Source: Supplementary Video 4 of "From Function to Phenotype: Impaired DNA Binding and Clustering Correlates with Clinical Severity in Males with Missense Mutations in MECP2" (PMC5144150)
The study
The authors express GFP-tagged wild-type or mutant human MeCP2, a methyl-DNA-binding protein mutated in Rett syndrome, in C2C12 mouse myoblasts, and compare how the proteins bind DNA, organise chromatin and move in the nucleus.

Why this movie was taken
It is one of six live-cell FRAP (fluorescence recovery after photobleaching) movies, one per protein; by caption and file order this is the T158M mutant (no label in the frames). Green is the MeCP2_E1-GFP fusion protein; there is no DNA stain in this movie. One nucleus is shown in a single panel. Chromocenters are clusters of heterochromatin, and a chromocenter is the bleaching target. Stated protocol: 37 °C, 5% CO2, confocal, 25 pre-bleach frames, a bleach of about 200 µs with a 405 nm laser, then at least 200 frames at equal intervals. A figure legend gives 108.784 ms per frame; no clock or scale bar is present.

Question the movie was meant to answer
Does GFP signal return to a bleached chromocenter when MeCP2 carries T158M, and if so how fast and how completely?

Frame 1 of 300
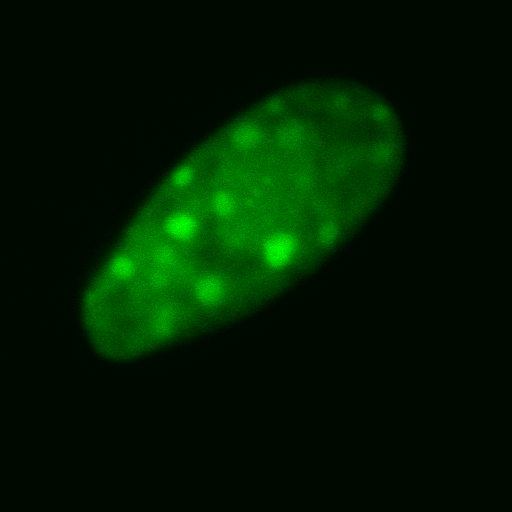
This myoblast nucleus holds T158M MeCP2-GFP in two pools: one concentrated on chromocenters, the other spread through the nucleoplasm. In mouse cells, chromocenters are clustered pericentromeric heterochromatin, rich in methylated major satellite repeats, which MeCP2 grips through its methyl-CpG-binding domain. Threonine 158 helps stabilise that domain, and other work shows that T158M weakens binding to methylated DNA. Here the mutant still reaches the nucleus, with almost no signal outside it, and still accumulates at a dozen or more rounded foci, so some heterochromatin affinity remains. The substantial diffuse signal between foci fits a sizeable free or weakly bound pool, though overexpression could also fill the nucleoplasm. Foci differ in brightness, probably through satellite DNA content and how centrally each sits in the focal plane. Darker nucleoplasmic patches may be nucleoli or chromatin with few binding sites.

No focus shows a bleached gap, consistent with the pre-bleach steady state, in which binding and release should balance even though the pattern looks fixed. Bleaching one chromocenter will destroy its fluorescence while presumably leaving its binding sites, so any return must come from unbleached molecules arriving and replacing dark ones. The rate will reflect diffusion and unbinding; the extent, how much protein is exchangeable.

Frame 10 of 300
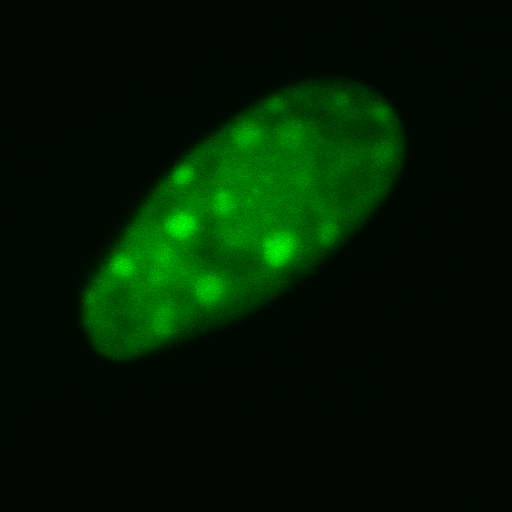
The nucleus stays at its pre-bleach steady state: over about one second, the T158M protein keeps the same split between chromocenters and nucleoplasm, and no focus appears, merges or loses its signal. The chromocenters also hold their arrangement relative to one another, as expected for large heterochromatin clusters constrained by the surrounding chromatin. A later change of fluorescence within a focus over a similar time would therefore be hard to explain by the chromocenter itself moving away.

This stability does not show that the mutant is tightly bound. Molecules could be leaving and rebinding many times a second, and because all copies carry fluorescent GFP, equal exchange is invisible. The faint small foci in the central nucleoplasm vary only within noise, so they give no evidence of binding or release. Repeated scanning has caused no obvious progressive loss so far, leaving a usable baseline for the bleach.

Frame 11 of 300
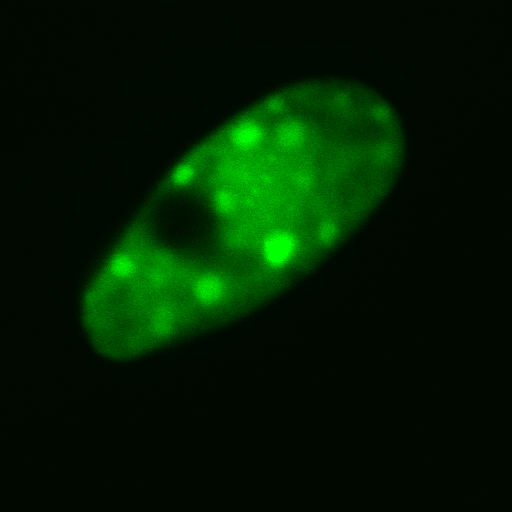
The targeted chromocenter has lost about 97% of its T158M MeCP2-GFP signal within one frame, about 0.1 s by the legend, as expected from photobleaching rather than protein release. The heterochromatin and dark protein presumably remain. The gap is about two and a half times the chromocenter's width at half depth, so surrounding nucleoplasmic protein was bleached too; its graded edge probably combines the light profile with early diffusion. Recovery will therefore need molecules to cross this depleted zone before exchanging at binding sites. No focus is yet discernible inside.

Elsewhere GFP becomes brighter: by about half in the central nucleoplasm, by more in the chromocenter bordering it on the bleached flank, but by only about a tenth at either end of the nucleus. The whole nucleus gains signal despite the bleach, so protein has not simply moved there; scattered 405 nm light probably returned dark-state GFP to fluorescence. That complicates normalising the recovery, but it also marks a patch of extra-bright protein whose spread can be followed. The bleach comes after ten displayed frames, not the stated 25, so the movie may be trimmed or its protocol different.

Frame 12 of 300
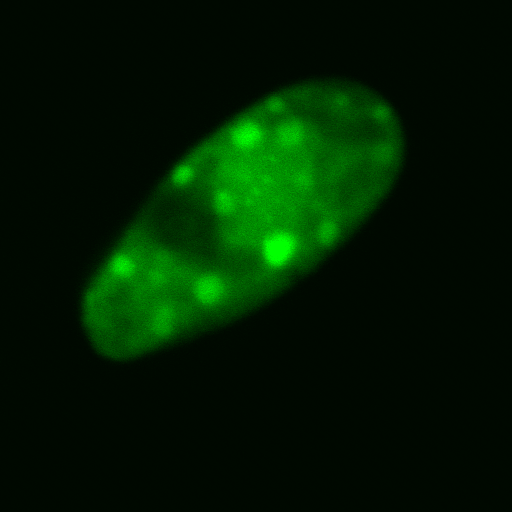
Fluorescent T158M protein is already moving into the bleached zone, about 0.1 s after the bleach was first seen. The gap is shallower and its margins are more blended, with a weak haze now reaching its middle. This speed fits a mobile nucleoplasmic pool that diffuses in while swapping places with bleached molecules, probably slowed by brief binding along the way. No chromocenter stands out clearly within the haze, so the early return is mainly nucleoplasmic refilling, and rebinding to heterochromatin is not yet resolved. Bleached GFP recovering in place could contribute, but recovery of dark molecules still bound to the chromocenter should tend to redraw the focus.

The central nucleoplasm and the chromocenters beside the gap dim slightly. They are probably losing fluorescent molecules and receiving dark ones, although reversal of the GFP brightening seen at the bleach would look similar. The unbleached chromocenters keep their positions, so drift does not explain the refilling.

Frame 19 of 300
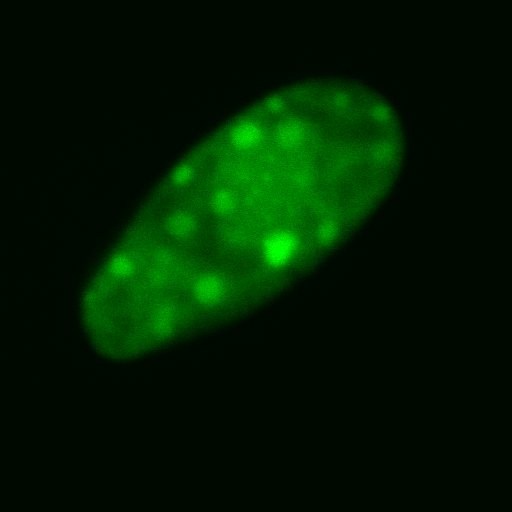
Fluorescent T158M protein is now repopulating the bleached chromocenter: a faint focus emerges about 0.2 s after the bleach was first seen, then brightens steadily to a clear rounded body with nearly 60% of its pre-bleach brightness by about 0.9 s. The nucleoplasm around it fills over the same period, but the focus soon outshines it, so arriving molecules are being retained by heterochromatin, whose binding sites survived the bleach. For this to happen, many dark copies must have unbound within a second, consistent with weak, short-lived binding by the mutant.

The focus rises across its whole width, without a visible front moving inward from its rim. Incoming protein therefore probably permeates the chromocenter quickly, although optical blur could hide a brief gradient. Meanwhile the central nucleoplasm, brightened at the bleach, dims, while foci and nucleoplasm at the broad end of the nucleus gain about a tenth. Simple decay of the brightening would not raise the far end, so bright molecules are probably travelling through the nucleus as well as into the gap. Recovery in the bleached focus is still rising, so its final extent cannot yet be judged.

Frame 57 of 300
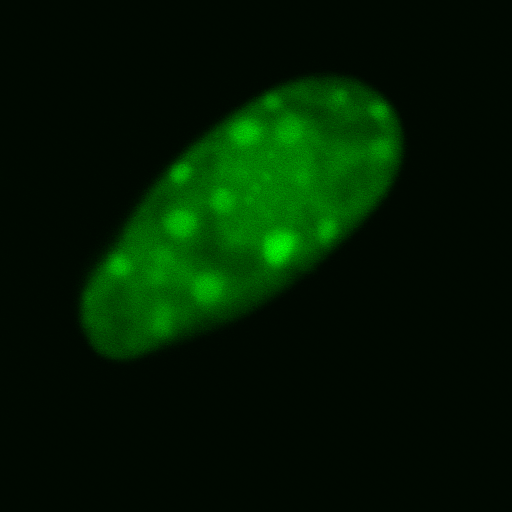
The bleached chromocenter is approaching a new exchange balance. Its T158M signal keeps rising until roughly 3 s after the bleach was first seen, by the legend's timing, then levels near three quarters of its pre-bleach brightness up to about 5 s. The early climb probably reflects diffusion plus rapid turnover of weakly bound protein, and the slowing is expected as bright and dark molecules even out locally. The focus is again as bright as several neighbours, but it began brighter than they did: set against the three nearest chromocenters outside the gap and toward the narrow end, it has regained about 85%. Longer-bound copies could account for some of the shortfall, and so could the focus itself, whose outline is now slightly broader than before the bleach.

The extra-bright protein also spreads. Central nucleoplasm and the brightest chromocenter dim, while foci and nucleoplasm at the broad end keep brightening to about 30% above their pre-bleach level, and the narrow end falls below its own. Total nuclear signal changes little, so this is mainly redistribution: molecules cross much of the nucleus within seconds. The tiny central foci persist in place, so they are probably real small binding clusters rather than noise.

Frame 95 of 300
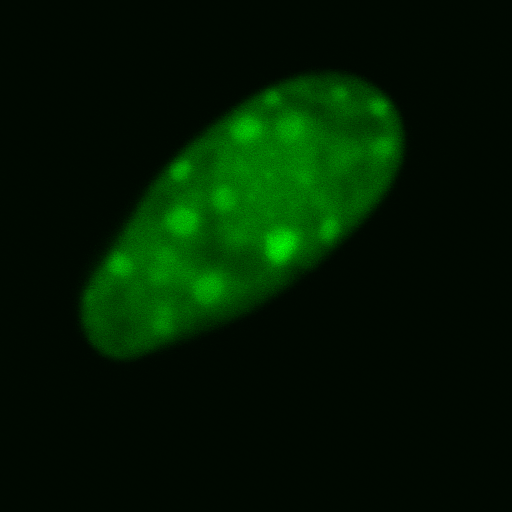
The T158M protein now appears close to a new exchange balance at the bleached site: from about 5 to 9 s after the bleach, the chromocenter there shows no clear further rise and keeps no dark core. This fits most bound copies having exchanged within the first few seconds, with further swaps hidden because bright and dark molecules are already mixed locally. The nucleus as a whole dims by about 3%, probably through scanning loss. A small immobile or slowly exchanging fraction cannot be excluded, since the focus stays dimmer against its neighbours than before the bleach.

The broad end holds the signal it gained while the centre and narrow end dim, so spreading of the extra-bright protein has slowed but not evened out the nucleus.

The chromocenters shift slightly together, more toward the broad end of the nucleus than the narrow one, while keeping their neighbours. That fits slight nuclear deformation or drift, not rearrangement of heterochromatin. The tiny central foci remain faintly brighter than the nucleoplasm around them, as expected of small binding clusters that stay in place.

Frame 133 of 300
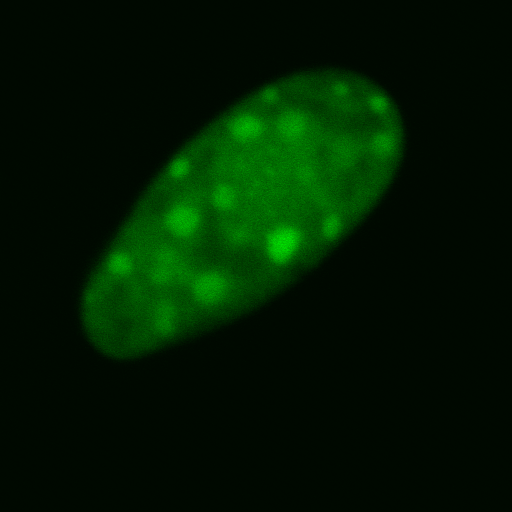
The T158M protein stays near its exchange balance from about 9 to 13 s after the bleach, with no chromocenter gaining clearly on its neighbours. A sizeable fraction exchanging over several seconds should have let the bleached focus keep catching up, so its absence strengthens the case that most bound copies swapped within the first few seconds. It cannot exclude copies that stay bound for much longer than this, because the focus remains below its former rank.

Most chromocenters and the nucleoplasm dim slightly together with roughly the same contrast, which fits imaging loss rather than net release from heterochromatin. The bleached chromocenter, however, has broadened: its outline now covers over a quarter more area than before the bleach, so some of its lost brightness may be protein spread over a wider body. Local loosening of chromatin after the laser pulse or a change of focus could do this.

The nucleus also deforms a little and becomes slightly wider: chromocenters at its broader end move outward with the nuclear edge, while those at the narrow end move less. Cytoskeletal forces or slight cell movement could cause this uneven shift; uniform stage drift alone could not. A faint focus between the mid-sized central chromocenter and the brightest one is becoming more distinct, possibly through the same change of depth.

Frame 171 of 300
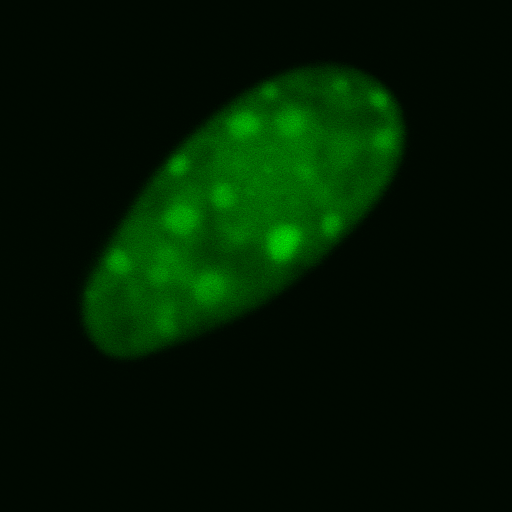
The T158M protein remains near exchange balance from about 13 to 17 s after the bleach: no chromocenter gains clearly on the others, and the contrast between heterochromatin and nucleoplasm holds at most foci with little further dimming. This adds no sign of a slow recovery phase, although a long-bound fraction that does not exchange in this time would still leave no trace of rising signal.

What changes is the nucleus's geometry. Its chromocenters shift gradually in one direction, more at the broad end than the narrow end, while keeping their neighbours, and the nucleus grows slightly wider with hardly any change in length. The pair of hazy, touching foci near the narrow end stays a pair, and the brightest chromocenter keeps its slightly elongated outline, so no heterochromatin splits, fuses or rounds up. Spreading, tilting or rolling of the nucleus explains the motion more readily than rearrangement inside it.

The tiny central foci are still faintly present in place, which supports stable small clusters whose visibility varies with focus and noise.

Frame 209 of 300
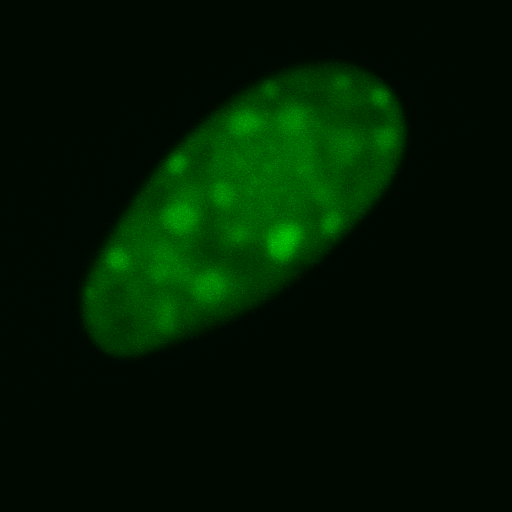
The T158M protein shows no new exchange phase from about 17 to 21 s after the bleach. Chromocenters and nucleoplasm dim by about 6% overall, as expected from continued imaging loss, and the bleached focus keeps its rank.

The dimming is uneven: foci at the broad end lose about a tenth of their signal, while chromocenters toward the narrow end lose only about half that. Further mixing of bright molecules toward the narrow end would do this, but so would the broad-end foci slipping from focus, because several of them and the mid-sized chromocenter also soften. The two touching foci near the narrow end stay distinguishable, and the faint focus beside the brightest chromocenter stays in view, so no heterochromatin body appears or is lost.

Chromocenters at both ends now shift by similar small amounts, while those in the middle move least, so the nucleus is probably still tilting or deforming as well as drifting. Such focal shifts limit how finely one chromocenter's late plateau can reveal a small immobile fraction.

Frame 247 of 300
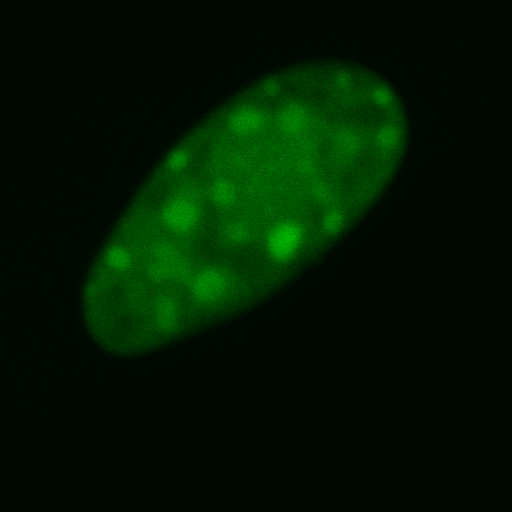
The T158M protein stays near exchange balance from about 21 to 26 s after the bleach. Chromocenters and nucleoplasm dim together by about 5%, with no focus catching up on the others and most of them keeping their contrast with the nucleoplasm. That is what imaging loss should look like; net release from heterochromatin would instead flatten the contrast everywhere. The bleached chromocenter and the large one beyond it toward the opposite nuclear edge do flatten slightly as they broaden, which points to local loosening or defocus of those two bodies. A small long-bound fraction still cannot be ruled out.

The faint focus between the mid-sized central chromocenter and the brightest one keeps its contrast, so it is a lasting feature of this optical slice. The chromocenters keep their neighbours but shift unevenly: those along the long flank opposite the brightest chromocenter move most, while the brightest one hardly moves. The unevenness therefore also runs across the nucleus, not just from broad to narrow end, consistent with slight rolling or deformation of the nucleus.

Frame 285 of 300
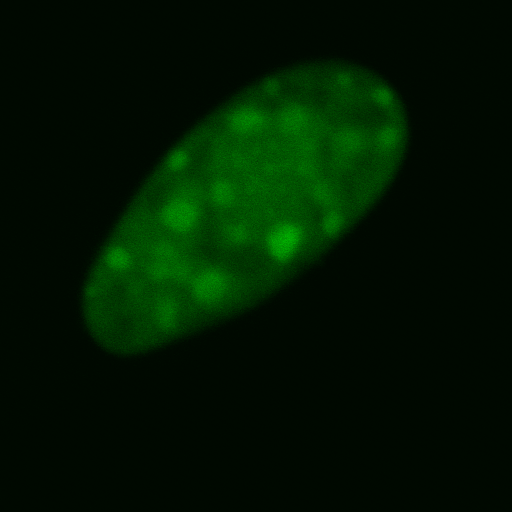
The T158M protein stays near exchange balance from about 26 to 30 s after the bleach. No chromocenter gains on its neighbours, and most heterochromatin keeps its contrast with the nucleoplasm while both dim by a further 5 to 6%, as expected from continued imaging loss. The nucleus has almost stopped moving and widening: most chromocenters, including the brightest, stay in place to within a small fraction of their width.

The plateau has now lasted many times longer than the recovery that led to it. Most visible bound protein therefore seems to exchange within seconds. The bleached focus still sits a little over a tenth below its expected rank among the nearest chromocenters, and this gap has not closed, so any missing protein is either held for much longer than 30 s or only appears missing because the chromocenter has broadened. The chromocenters remain enriched throughout, so they persist as stable collections of binding sites whose occupants keep changing.

Whether this turnover is faster because of T158M cannot be judged from this nucleus alone. In other FRAP work, T158M is more mobile than wild-type MeCP2 [PMC4731022], but a quantitative comparison needs matched, normalised curves corrected for imaging loss and for the brightening at the bleach.

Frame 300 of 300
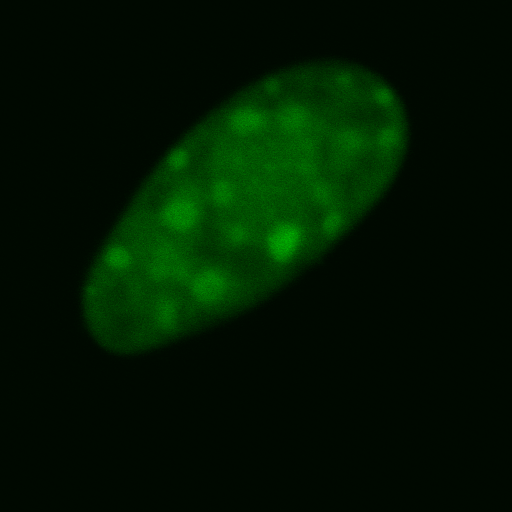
The T158M protein ends the movie still near exchange balance: from about 30 to 31 s after the bleach, chromocenters and nucleoplasm keep their contrast, and any dimming or shift of foci is barely above frame-to-frame noise. The brightest chromocenter holds its shape and place, so the slight nuclear deformation seen earlier has almost stopped over this interval.

For this nucleus, then, fluorescence does return to the bleached chromocenter, reaching half of its plateau in about 0.3 s and nearly all of it within about 3 s, with no clear slow phase afterwards. The simplest explanation is that heterochromatin keeps its binding sites while most mutant molecules stay on them only briefly, so dark copies leave and bright ones replace them. The focus ends at about half its pre-bleach brightness, but the whole nucleus has lost about a quarter through imaging, and the chromocenters nearest to it have fallen to about 60%. A long-bound fraction of around a tenth would fit the remainder; broadening of the chromocenter would too. In the paper's wild-type movie the bleached chromocenter regains only about an eighth of its signal in the first 2 s, as expected if T158M weakens binding, though one nucleus each cannot establish that.

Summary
T158M MeCP2-GFP occupies two connected pools in this nucleus: one enriched on chromocenters, the other spread through the nucleoplasm. Over the first second the pattern is steady, although molecules may be exchanging unseen. The bleach (frame 11) makes one chromocenter and its surroundings dark, while GFP elsewhere brightens, by about half in the central nucleoplasm, probably through a 405 nm photophysical effect. By 0.1 s, by the legend's timing, nucleoplasmic protein is refilling the gap. A faint focus emerges at about 0.2 s and is a clear chromocenter by 0.9 s, so arriving protein is being retained at surviving binding sites. The rise ends by about 3 s. Meanwhile the brightened protein spreads: the centre dims as the broad end of the nucleus climbs about 30% above its starting level by 5 s. From then to 31 s, signal falls mainly through imaging loss, while the nucleus slowly shifts and widens. The heterochromatin clusters persist and keep their neighbours. The simplest model is a stable set of binding sites whose mutant occupants bind briefly, leave and are replaced.

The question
Yes, signal returns to the bleached chromocenter. Frames 10–12 show the loss and first refilling, frames 13–38 nearly all of the return, and frames 57–300 the plateau. Half of the plateau is reached in about 0.3 s and nearly all of it in 3 s. At 5 s the focus has about 74% of its pre-bleach brightness, or about 85% when set against three nearby chromocenters; that relative level stays at 85–87% to the end. Against the brightest chromocenter it regains just under 80%, but that one lies where the bleach light brightened GFP and was clipped by the display early on. A slow fraction of about a tenth is possible, but the bleached chromocenter also broadens, which lowers its brightness without any protein being missing. In the paper's wild-type movie the bleached chromocenter regains only about 12% of its signal in 2 s and about half in 30 s, filling first as a ring. In-place GFP recovery there cannot exceed a few percent in the first half-second, so if it behaves alike here it cannot explain this return. The contrast fits weakened binding by T158M, in line with other FRAP work [PMC4731022], but one nucleus per protein is not a measurement of the mutation's effect.

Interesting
1. The bleach light acts as an accidental photoactivation. Bright protein from the centre reaches the broad end in about 5 s, yet the broad half stays brighter than the narrow half, each relative to its own start, to frame 300. Local exchange is therefore fast, but mixing along the nucleus may be incomplete, perhaps slowed by repeated binding; tilt of the nucleus could also contribute. I am confident of the spread and less so of the cause of the lasting imbalance. Deliberate photoactivation at one end would test it.

2. The bleached chromocenter's outline grows by about 16% in area by 5 s and by about half by the end, while one other large chromocenter grows by about a quarter and most of the others change little. Bleached chromocenters also broaden in the P152R, R111G and wild-type movies. UV damage is known to decondense chromatin [PMC4169462], so the 405 nm pulse may loosen the target; a focal change is the alternative. Confidence is moderate. A DNA stain or histone marker, with a weaker or longer-wavelength bleach, would separate them.

3. The nucleus widens by roughly 7% with little lengthening, its broad end and one flank moving most and the chromocenters near the middle about half as far. A faint focus beside the brightest chromocenter grows more distinct by frame 133 and then stays so, more likely a change of depth than new clustering. I am confident of the motion but not its cause: rolling, flattening or swelling could each explain it. Fast z-stacks with a histone marker, an unbleached control and actin or myosin inhibition would separate these.

